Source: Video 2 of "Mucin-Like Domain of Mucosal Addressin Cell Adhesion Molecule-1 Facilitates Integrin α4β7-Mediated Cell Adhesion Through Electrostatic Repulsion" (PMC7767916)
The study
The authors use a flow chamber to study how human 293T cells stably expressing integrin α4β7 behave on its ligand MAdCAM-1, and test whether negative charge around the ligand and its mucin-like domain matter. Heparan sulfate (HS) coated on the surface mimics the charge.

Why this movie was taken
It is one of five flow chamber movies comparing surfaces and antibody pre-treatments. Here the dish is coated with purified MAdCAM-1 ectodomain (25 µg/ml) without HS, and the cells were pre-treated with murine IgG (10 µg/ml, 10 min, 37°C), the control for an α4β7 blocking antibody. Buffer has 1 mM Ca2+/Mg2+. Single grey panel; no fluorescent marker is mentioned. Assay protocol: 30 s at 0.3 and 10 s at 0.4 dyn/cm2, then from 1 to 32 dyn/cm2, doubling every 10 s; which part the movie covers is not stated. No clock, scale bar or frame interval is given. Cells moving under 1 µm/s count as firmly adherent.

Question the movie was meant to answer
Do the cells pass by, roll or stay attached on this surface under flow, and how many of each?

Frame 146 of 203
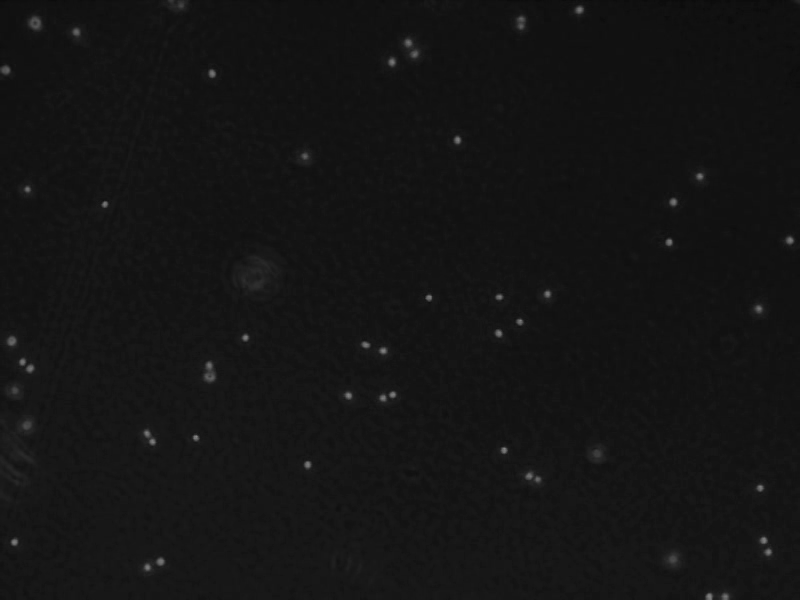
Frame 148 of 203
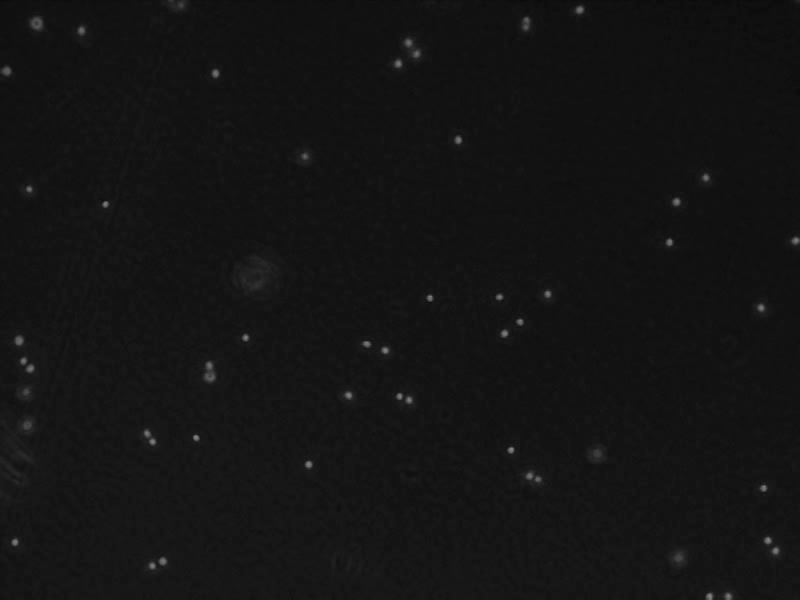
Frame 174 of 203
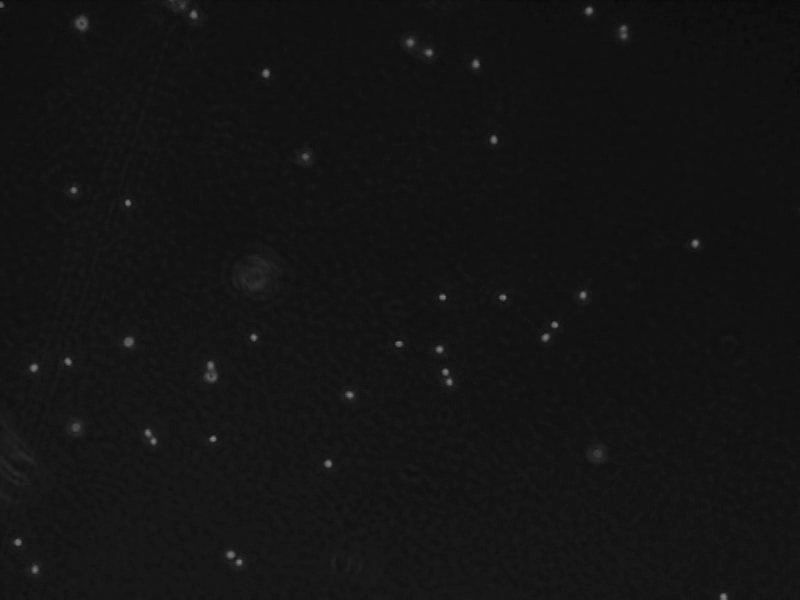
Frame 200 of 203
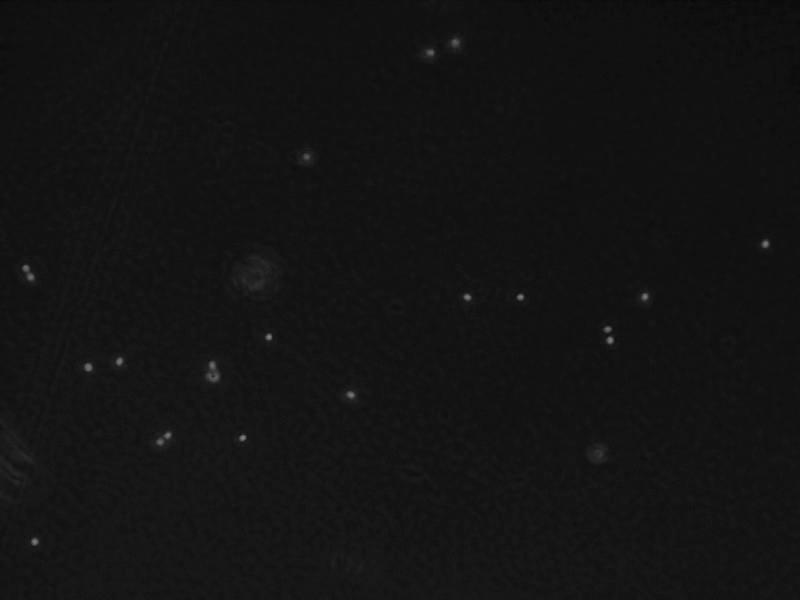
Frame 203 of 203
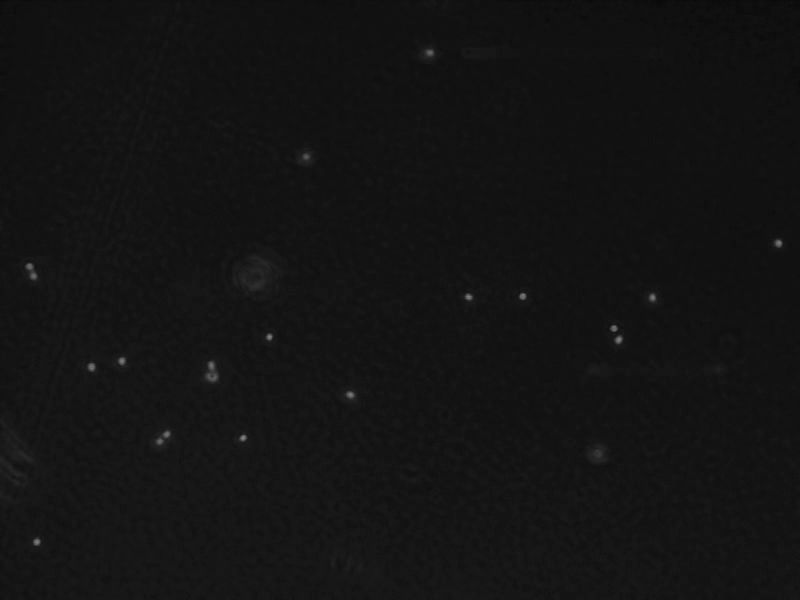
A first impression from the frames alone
Tilted doublets roll obliquely across the flow, in the direction set by their axis. Seen: from about frame 162 to 185 this pair shifts sideways by roughly 3 to 4 cell diameters while advancing about 8 to 9. The neighbouring single rolls at similar speed along a straight line, so the flow itself is not oblique. The pair's axis is tilted, with the lane-side cell trailing, and between frames 168 and 185 its path runs close to perpendicular to that axis. Two other tilted pairs also drift to the side their tilt predicts, but much more weakly. Inference: two cells joined rigidly and bonded along both contact areas behave like a short roller and steer themselves across streamlines. This brings the pair into contact with the single to form a column of three, and pair and single are later lost. Steered rolling could explain how adherent cells meet neighbours outside their own streamline. Note 14 mentions sideways rolling without explaining it. Part of the shift at frames 162-168 is the pivot itself.

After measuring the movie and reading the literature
Touching rolling cell pairs drift sideways
In 11 of 11 tilted, isolated pairs of touching cells in two movies, the rolling pair drifted sideways in the direction predicted by its tilt, while single cells rolled almost straight downstream; why this happens was not tested.

What could not be tested comes first. Whether both cells of a pair turn about a common axis, and whether they are rigidly joined, cannot be seen here; and in the movies without ligand or with blocking antibody no rolling pairs remain. What follows shows a drift, not its cause.

Cells held by integrin to a coated wall normally roll straight downstream. The first reader noticed a touching pair that did not. I tracked bright cell centres in Movie 2 and the companions. The event is real: from frame 162 to 185 the pair moves 72 px downstream and 29 px sideways at constant spacing, while the single in the next lane moves 74 and 0.3 px. From 168 to 185 its path lies 19 deg off the flow; the perpendicular to its axis lies 28 deg off. It steers towards that perpendicular without reaching it.

I then took every isolated touching pair that rolled in movies 2 and 3. In 11 of 11 tilted pairs the drift is to the predicted side: 7 of 7 in Movie 3, and 8 of 8 after removing the three pairs the first reader named. Drift scales with tilt (13 pairs, r about 0.82). Without the isolation rule, set after a first pass, it is 20 of 22. Single cells average a slope of 0.009.

Does this need contact? Partly. Touching pairs drift about three times more than separated neighbours at 13.5-26 px (coefficients 0.65 and 0.21, interval of the difference 0.11-0.77). But those neighbours also drift the predicted way in 8 of 9 cases, and when rotating windows are dropped the difference is no longer secure (0.49 against 0.25). One pair drifted no less while apart. No effect remained in isolated neighbours 25-35 px apart. A fluid push between cells held back in flow has the same sign and short range, so it probably contributes. Pivoting contributes too, since removing it lowers the coefficient.

I favour partial roller steering at about 55%: 6 of 11 tilted pairs reach at least half the full-roller slope, though 4 of 11 stay below a fifth. That the drift helps cells meet others rests on one event: the pair comes within one cell spacing of the single at frames 183-194.

The source paper reports counts, velocities and detachment, not pairs. The nearest paper opened deflects single cells with slanted ligand stripes; what is new is drift set by pair tilt. The principle is ordinary mechanics, so the interest is modest, mainly for anyone averaging rolling tracks that include pairs.

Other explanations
1) Fluid coupling between two cells held back in the flow, about 28% as main cause: gives the same sign, falls with distance. For: near neighbours that do not touch drift the same way (8 of 9; 0.21) and the effect is gone by about 25-35 px. Against: touching pairs drift about three times more; drag anisotropy of a dumbbell is only of order 10% (established knowledge, wall case not computed). Invisible membrane tethers joining near neighbours could also explain the near effect; untested.
2) Pivoting about a stuck member, about 12%: seen at frames 162-168, and the coefficient falls from 0.65 to 0.49 when rotating windows are dropped. Against: signs stay 7 of 7 and both members often drift equally (-0.31/-0.32; -0.24/-0.24; 0.22/0.22).
3) Oblique flow, stage drift or uneven ligand, about 3%: singles go straight and opposite tilts drift oppositely.
4) Tracking artefact or chance, about 2%: visible in raw frames; only 13 pairs, windows in a pair not independent.

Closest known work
Nearest: PMC3110418 (opened): single HL60 cells roll sideways along inclined P-selectin edges. Same: lateral displacement of rolling cells. Differs: set by the pattern, not by cell pairing. Left as new: drift sign set by the tilt of a touching pair on a surface coated without a deliberate pattern.
PMC8020797 (opened in part): magnetic doublet microrollers on vessel-like walls; a two-sphere roller, but field-driven, with no tilt-drift relation in the passages read.
PMC5752937 (opened in part): filamentous influenza C moves straight and changes direction after flopping to a new angle; authors argue against simple rolling; no flow.
PMC5349612 (opened, no matching passage): rotation of single rolling cells.
PMC4474963 (abstract only): simulated neutrophils with pseudopods; no pairs.

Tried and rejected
Oblique flow or stage drift: rejected by single cells (mean slope 0.009). 
Non-touching neighbours as a clean zero control: failed. All neighbours 15-26 px apart gave r=0.78 (21 pairs), 20-35 px gave 33 of 40 signs; both include members of larger clusters. Isolated ones 15-26 px apart still gave r=0.76, p=0.017, 6 of 7 signs (9 pairs); the 14.5-22 px bin gave 0.44 (4 pairs), 18-25 px 0.24 (-0.01 to 0.49), 25-35 px -0.04. So the drift is strongest in touching pairs but not confined to them.
Contact effect with rotating windows dropped: not significant. 
Full-roller geometry for every pair: rejected; most fall short. 
Tightness of the pair as predictor: not significant. 
Adhesion-blocked control: not testable.

